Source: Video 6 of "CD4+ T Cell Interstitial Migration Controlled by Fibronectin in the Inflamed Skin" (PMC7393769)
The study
The authors use intravital multiphoton microscopy of the ear dermis in living, anaesthetised mice to ask how the matrix protein fibronectin affects T cells. Fibronectin assembly is disturbed locally by injecting pUR4, a polypeptide based on a bacterial adhesin; III-11C is the control peptide.

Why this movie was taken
It is the pUR4-treated example in a comparison of encounters between T cells and antigen-presenting cells; a separate movie shows the III-11C control. Fluorescent ovalbumin-specific Th1 cells (green) were transferred into wild-type BALB/c mice immunised in the ear with ovalbumin in Complete Freund's Adjuvant, and imaged 3 days later. CD11c+ antigen-presenting cells (red) were labelled by intradermal anti-CD11c-PE with Fc block 2 h before imaging. White marks computed overlap between the rendered 3D surfaces of a T cell and a CD11c+ cell, scored as contact. Single panel, 3D volume in a gridded box; 60 frames, a little under 1 min apart; printed clock runs from 0 to about 53 min. Scale bar 20 µm.

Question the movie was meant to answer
How do Th1 cells and CD11c+ cells behave relative to each other at the treated site, and how long does any contact last?

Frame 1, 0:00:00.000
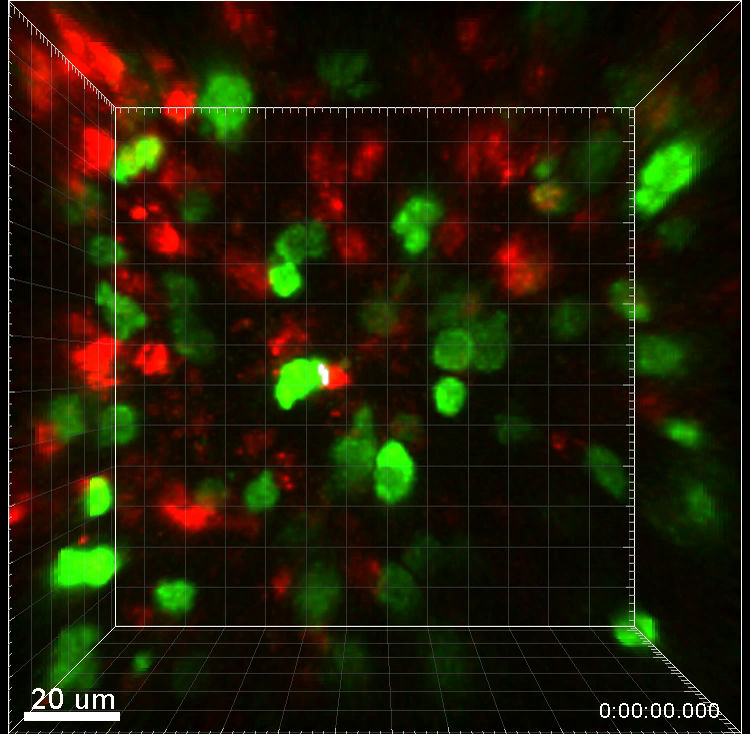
The inflamed dermis is in its effector phase: ovalbumin-specific Th1 cells have already entered the tissue and share it with CD11c+ antigen-presenting cells. In such tissue, Th1 cells generally crawl through the matrix, partly using integrins that bind fibronectin, and sample antigen-presenting cells. When the T cell receptor recognises ovalbumin peptide on MHC class II, a T cell can slow, hold the contact and release cytokines such as IFN-γ, which activates nearby myeloid cells. pUR4 disturbs fibronectin assembly, so the movie probes how T cells meet and stay with CD11c+ cells when that scaffold is impaired; fibronectin itself is not labelled.

At time zero, dozens of Th1 cells are scattered among unevenly distributed CD11c+ cells and smaller CD11c-PE-positive fragments, perhaps processes or debris. Many T cells are rounded and some elongated, but one frame cannot show who is migrating. One elongated Th1 cell near the centre already has a scored contact, a narrow patch where its end meets a small CD11c+ body. Other pairs look adjacent without being scored, and may lie at different depths. The overlap shows close apposition within optical resolution, not antigen recognition or a synapse, and this contact's start is unseen, so its measured duration will be a minimum.

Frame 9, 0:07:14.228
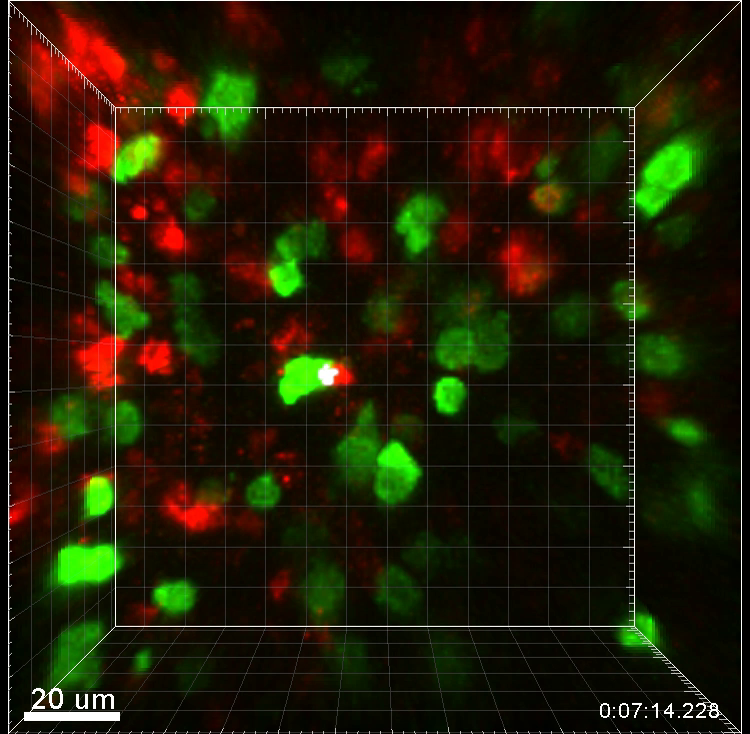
The Th1 cell and its CD11c+ partner hold their contact throughout these seven minutes, with the scored patch present at the same end of the T cell. In projection the patch first grows, shrinks by about 4.5 min, then ends at about 11 µm², twice its starting 5.5 µm². The T cell outline does not enlarge, so the T cell may be pressing its membrane further over its partner, but overlap between rendered surfaces is sensitive to small shape and signal changes, so a strengthening contact is not established.

Most other Th1 cells are also nearly stationary, including those without a scored contact: the brighter ones shift by about 1 µm or less in seven minutes. In another study of inflamed mouse ear, T cells slower than 2 µm/min were counted as arrested [PMC5705559], and these are far below that. They are not all inert: the bright cell below the central pair pushes out one flank, probably through cortical actin, without travelling. Impaired fibronectin guidance could leave cells without traction, but antigen-driven stopping, unlabelled partners or poor cell health could look the same. Only the control comparison can separate the effect of pUR4.

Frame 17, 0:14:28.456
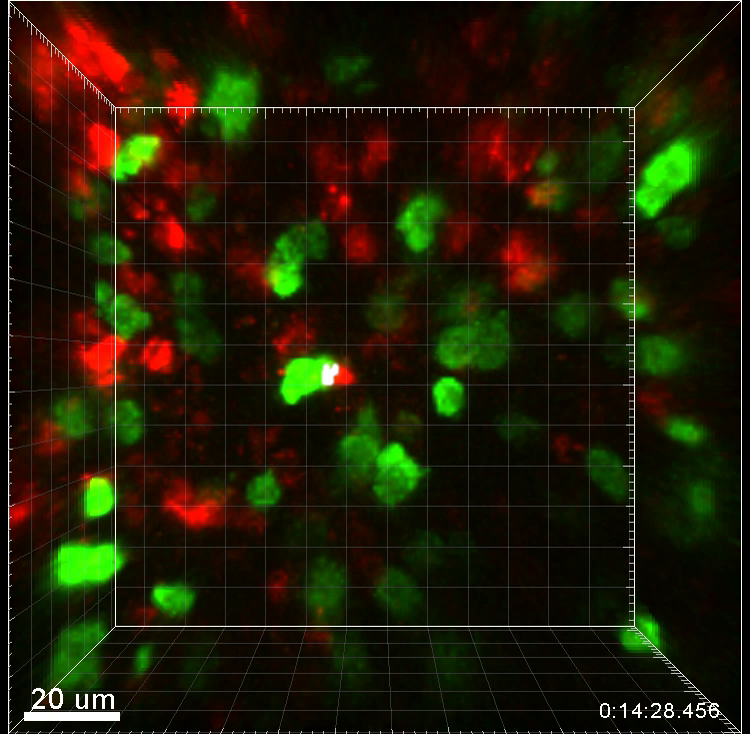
The contact between the Th1 cell and its CD11c+ partner has now lasted at least 14.5 minutes, with the scored patch still at the same end of the T cell. The patch changes outline but stays near 9–12 µm², about twice its starting size, so the earlier broadening has held without continuing. This persistence is longer than a brief sampling touch and fits an arrested, synapse-like contact. However, both partners stay in place, as do most unscored T cells, so the pair may persist partly because neither cell leaves.

Above this pair, another Th1 cell remodels without migrating: its bright, compact end changes shape, and the side facing a dim CD11c+ neighbour gains mixed T-cell and CD11c-PE signal that persists. It may be spreading against that cell, but no contact is scored there, and overlap in depth could give the same appearance. The Th1 cell below the pair puts out a small spike from its flank at 14.5 min. Such local shape changes suggest that some cells keep a working cortex while failing to translocate, which makes general cell death a less likely explanation for the stillness.

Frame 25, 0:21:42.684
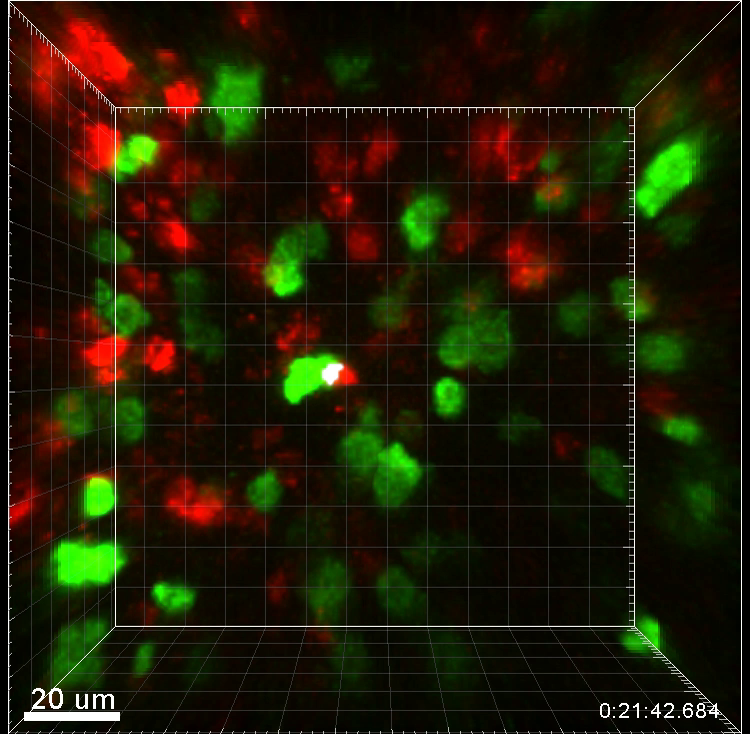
The scored Th1 cell keeps its contact with the CD11c+ cell past 21 minutes, still through the same end and with no new pairing scored elsewhere. The patch varies between about 9 and 14 µm² and edges upward, with its largest values after 19 min, while the T cell outline keeps its size. That is sustained apposition with at most slow spreading; the overlap cannot say whether a synapse is maturing. The T cell neither rounds up against its partner nor pulls away, as if held in place.

The wider population suggests why encounters stay so few: Th1 cells and CD11c+ cells largely keep the same neighbours, and displacements of about 1 µm or less include slight tissue drift. T cells that do not travel cannot scan new antigen-presenting cells, so contacts would be limited to partners already within reach. Disturbed fibronectin could contribute by reducing integrin traction, as Th1 motility in inflamed dermis has been reported to need αV integrins [PMC5063845], but that remains a guess here. The Th1 cell above the pair keeps its mixed-signal edge without further clear spreading, which leaves its possible unscored contact unresolved.

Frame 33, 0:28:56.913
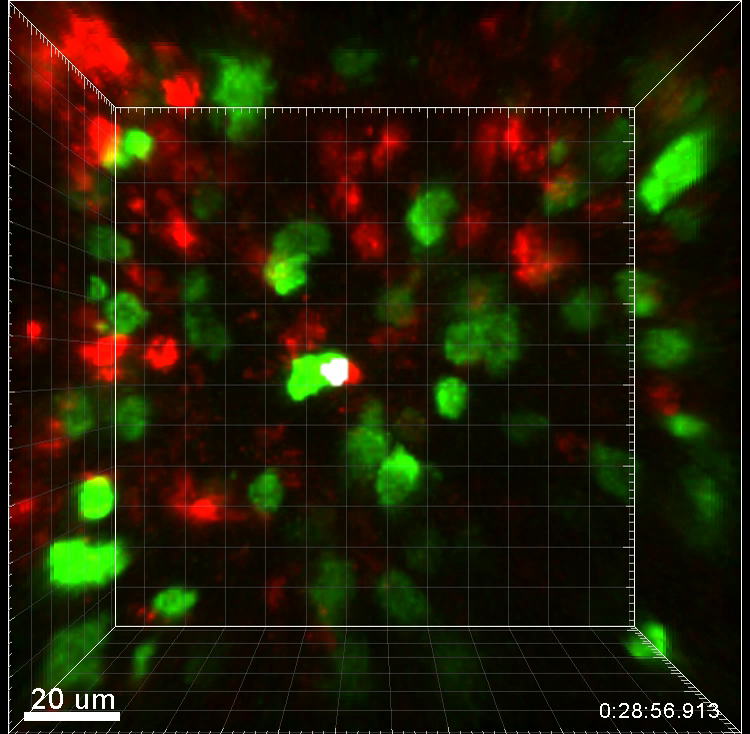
The Th1 cell still holds its CD11c+ partner, taking the contact to at least 29 minutes, and now more of the small partner lies within the scored overlap. The patch broadens unevenly from about 24 minutes, then steps up to about 22 µm² by 26 and stays large, while less of the CD11c+ body remains outside it. The T cell could be spreading its membrane over its partner, as actin-driven synapses do, but its body stays elongated and in place. The T cell's outline also begins to enlarge, and tissue drift starts here too, so brighter signal or a depth shift may explain part of the step.

The other Th1 cells still do not crawl: they keep their neighbours, and the slight outward spread of cells near the volume's edges fits tissue drift in depth, not dispersal. They do change shape. The Th1 cell below the pair draws its top to a point by 25 minutes, and a faint knob appears off its flank by 27. One Th1 cell abutting a large CD11c+ cell at the edge of the volume gains a mixed-signal border from about 26 minutes, though no new contact is scored.

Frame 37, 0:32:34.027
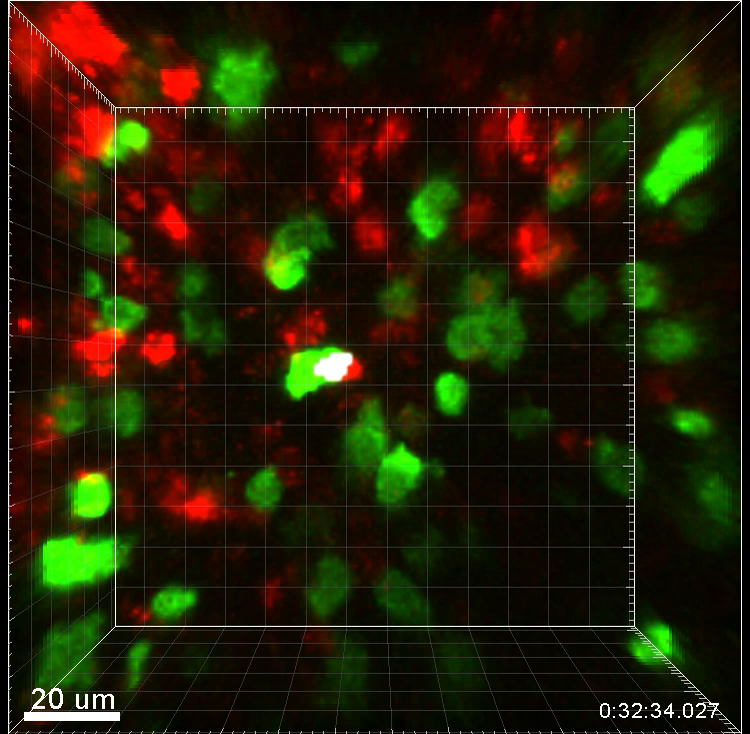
The Th1 cell keeps its CD11c+ partner past 32.5 minutes. The scored overlap dips by about a fifth by 31 minutes, then lengthens back along the T cell's body to about 32 µm², its largest so far. The newest overlap extends toward the T cell while a cap of the partner stays uncovered, so the T cell spreading over its partner, raised earlier, is not the only explanation. The CD11c+ cell could instead be sliding a process along the T cell, or the computed surfaces could be shifting with signal and depth.

Nearby Th1 cells reshape but do not travel. One beside a CD11c+ cell at the edge of the volume goes from rounded to broader and angular, with mixed signal along their border, perhaps flattening against it, though no contact is scored. The bright cell below the central pair keeps its pointed top, and the knob off its flank now joins the body through a thin stalk, making a process that reaches roughly 5–6 µm. Cortical remodelling therefore continues without migration, consistent with poor traction or local arrest.

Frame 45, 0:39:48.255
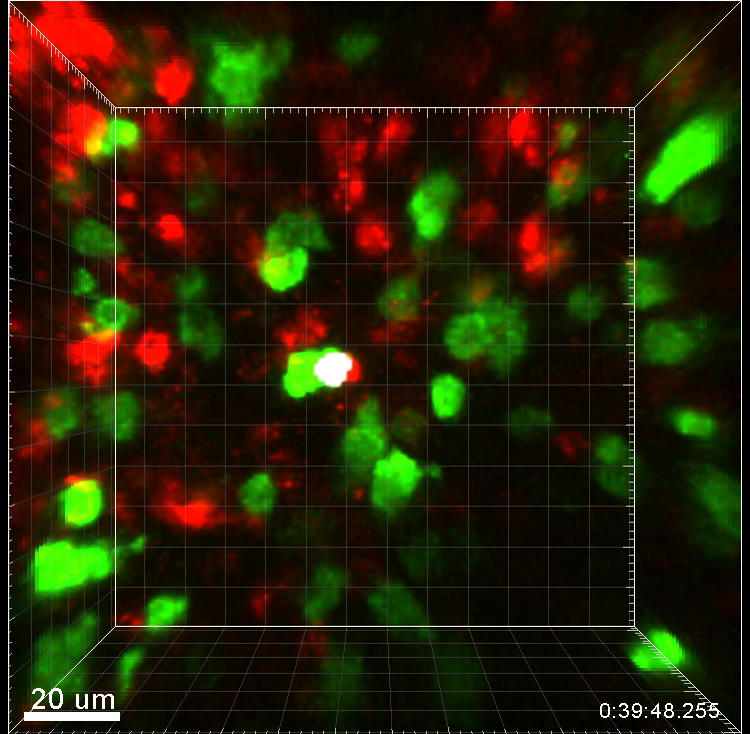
The Th1 cell keeps its CD11c+ partner for at least 39.8 minutes, still through the same end. The scored overlap becomes more rounded yet keeps enlarging, from about 32 to 40 µm², leaving only a rim of the partner uncovered. Progressive spreading of one cell over the other would fit. However, the T cell's visible outline enlarges as well and tissue drift is fastest in this interval, so growth of the true interface cannot be separated from shifting surfaces.

Several stationary Th1 cells now extend processes. A large one at the edge of the volume goes from a ruffled margin to a thin process by about 33.5 minutes, and the process persists while the body does not follow. Another edge Th1 cell turns ragged and grows an arm several µm long by 36 minutes. The Th1 cell below the central pair keeps its stalked flank process. These could be actin-based protrusions that find too little adhesion to pull the cell forward, or tethered trailing extensions; a dim neighbour cannot be excluded. Th1 and CD11c+ cells near the edge shift outward together, again as tissue drift, and no new contact is scored.

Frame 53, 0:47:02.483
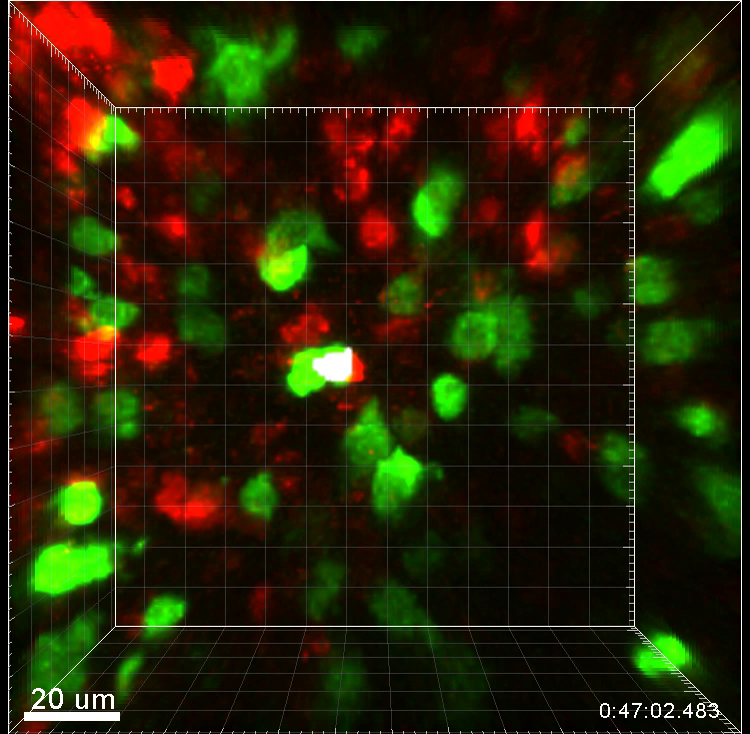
The Th1 cell still holds its CD11c+ partner, so the contact has lasted at least 47 minutes, almost the whole recording. The scored overlap briefly reaches back along the T cell at about 44 minutes (50 µm²), then returns to about 40 µm² by the end of the interval. The spike is transient, but the level beneath it stays about seven times the starting patch, so the earlier enlargement is being held. True spreading or shifts in the computed surfaces could give this.

The large Th1 cell at the edge of the volume fails to follow its thin process. The stalk thins and becomes nearly broken, while the tip stays as a compact, distinct body beside the cell. A breaking tether would fit, as would a stalk that slips out of depth. The ragged edge Th1 cell keeps a long arm, the dim cell behind the bright one above the pair holds a drawn-out tail, and the cell below the pair keeps its flank process. One abutting a large CD11c+ cell tapers on its far side while their mixed-signal border persists unscored. None of these shape changes becomes crawling, so the T cells still sample only their existing neighbours.

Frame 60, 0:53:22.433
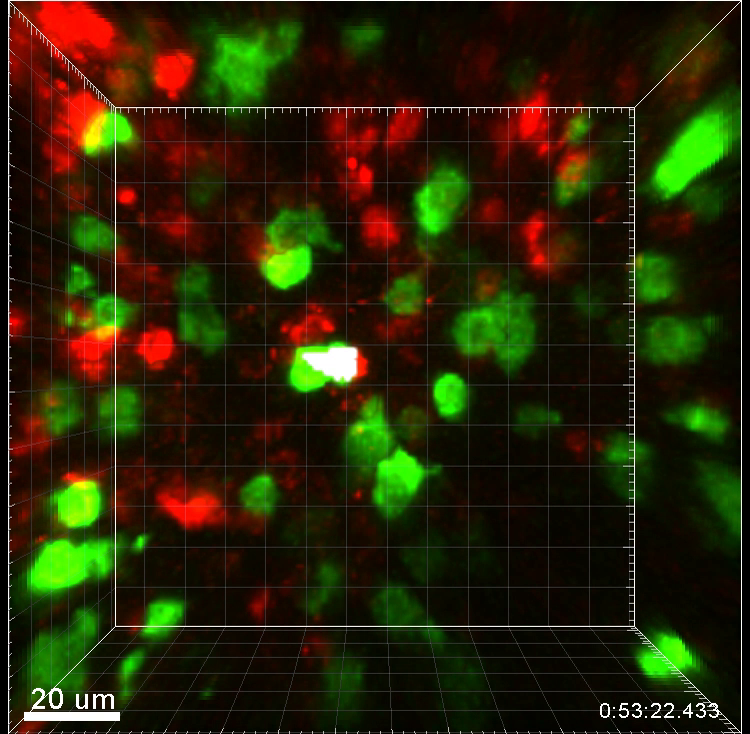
The Th1 cell still holds its CD11c+ partner as the recording ends, so their contact has lasted at least 53 minutes, with neither its start nor its end seen. By about 50.7 minutes the scored overlap runs along nearly the whole upper side of the T cell (61 µm²). It withdraws toward the contacting end by 52.5 and partly returns within a minute, ending near 53 µm², almost ten times its first size. The net enlargement fits gradual spreading between the cells, but drift and signal change over the second half prevent calling it a maturing synapse.

Other Th1 cells change shape without crawling away. The one abutting the large CD11c+ cell loses its far-side taper and rounds up, while their mixed-signal border broadens slightly, perhaps as it presses closer, yet remains unscored. Above the central pair, a sharper border separates the bright compact end from the dim part, so what I called one Th1 cell may be two. The large edge cell's process is now a compact bright body apart from the cell.

Prolonged pairing here thus accompanies widespread T cell arrest. Impaired fibronectin adhesion and antigen-driven stopping both remain possible; the III-11C control is needed to attribute either to pUR4.

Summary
Effector Th1 cells in inflamed dermis normally crawl along matrix fibres using αV integrins [PMC5063845], and can stop on CD11c+ cells presenting cognate antigen. In this pUR4-treated dermis, one elongated Th1 cell is already touching a small CD11c+ cell at 0 min and is still attached at 53 min. Their scored overlap enlarges almost ten-fold in projection, from 5.5 µm² at the start to about 11 by 7 min, 23 by 29 min, 40 by 40 min and 53 at the end, with brief reversals around 31, 46 and 52.5 min. The first doubling comes while the T cell's outline is constant. The later growth coincides with tissue drift, brighter signal and a larger T cell outline, so it may be partly computed. Other Th1 cells keep the same neighbours: those I tracked shift 8 µm or less in 53 min, drift included, and none averages more than about 0.5 µm/min over any ten minutes. They still change shape, and several extend processes, mainly from about 27 min, without following them. The cells therefore remain plastic but barely migrate, so they probably sample few new partners. Neither fibronectin nor T cell signalling is labelled, so the cause stays open.

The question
Partly answered. Th1 and CD11c+ cells mostly stay beside their existing neighbours, with one scored contact, present in every frame from 0 to 53.4 min; because neither its start nor its end was recorded, its full duration is unknown. The III-11C control movie looks different. Its Th1 cells rearrange within minutes, and scored contacts appear at several sites, most for minutes. The longest runs at one CD11c+ cell from the start to about 27 min, around a T cell side that keeps changing, and is then lost. Prolonged contact with arrest at the pUR4 site is therefore consistent with a treatment effect, but this is one movie of each kind. It cannot show that antigen was recognised or that effector function changed, and general arrest could prolong contact without stronger binding. More pairs and a signalling readout are needed.

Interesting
1. Several Th1 cells gain mixed T-cell and CD11c-PE signal at unscored borders, from about 26–33 min at two CD11c+ cells near the volume's edge. This could be flattening contact, membrane transfer (trogocytosis) or overlap in depth as the tissue drifts. Confidence is low; optical sections, varied surface thresholds and a membrane-labelled CD11c reporter would help.

2. The large edge Th1 cell's thin process, distinct from 33.5 min, loses its stalk by the end while its tip stays as a compact bright body. It may be a failed protrusion or a tether shedding membrane. The change is clear, its cause uncertain; faster imaging with F-actin and membrane reporters would distinguish them.

3. Th1 cells remodel without travelling. The cell below the central pair holds a stalked flank process of roughly 5–6 µm for about 20 min, and a ragged edge cell grows a longer arm. Shape dynamics may be uncoupled from traction. I am fairly sure of the behaviour, not the mechanism; drift-corrected tracking with III-11C, integrin blockade, MHC class II blockade and a viability reporter would separate poor adhesion, antigen arrest and damage.

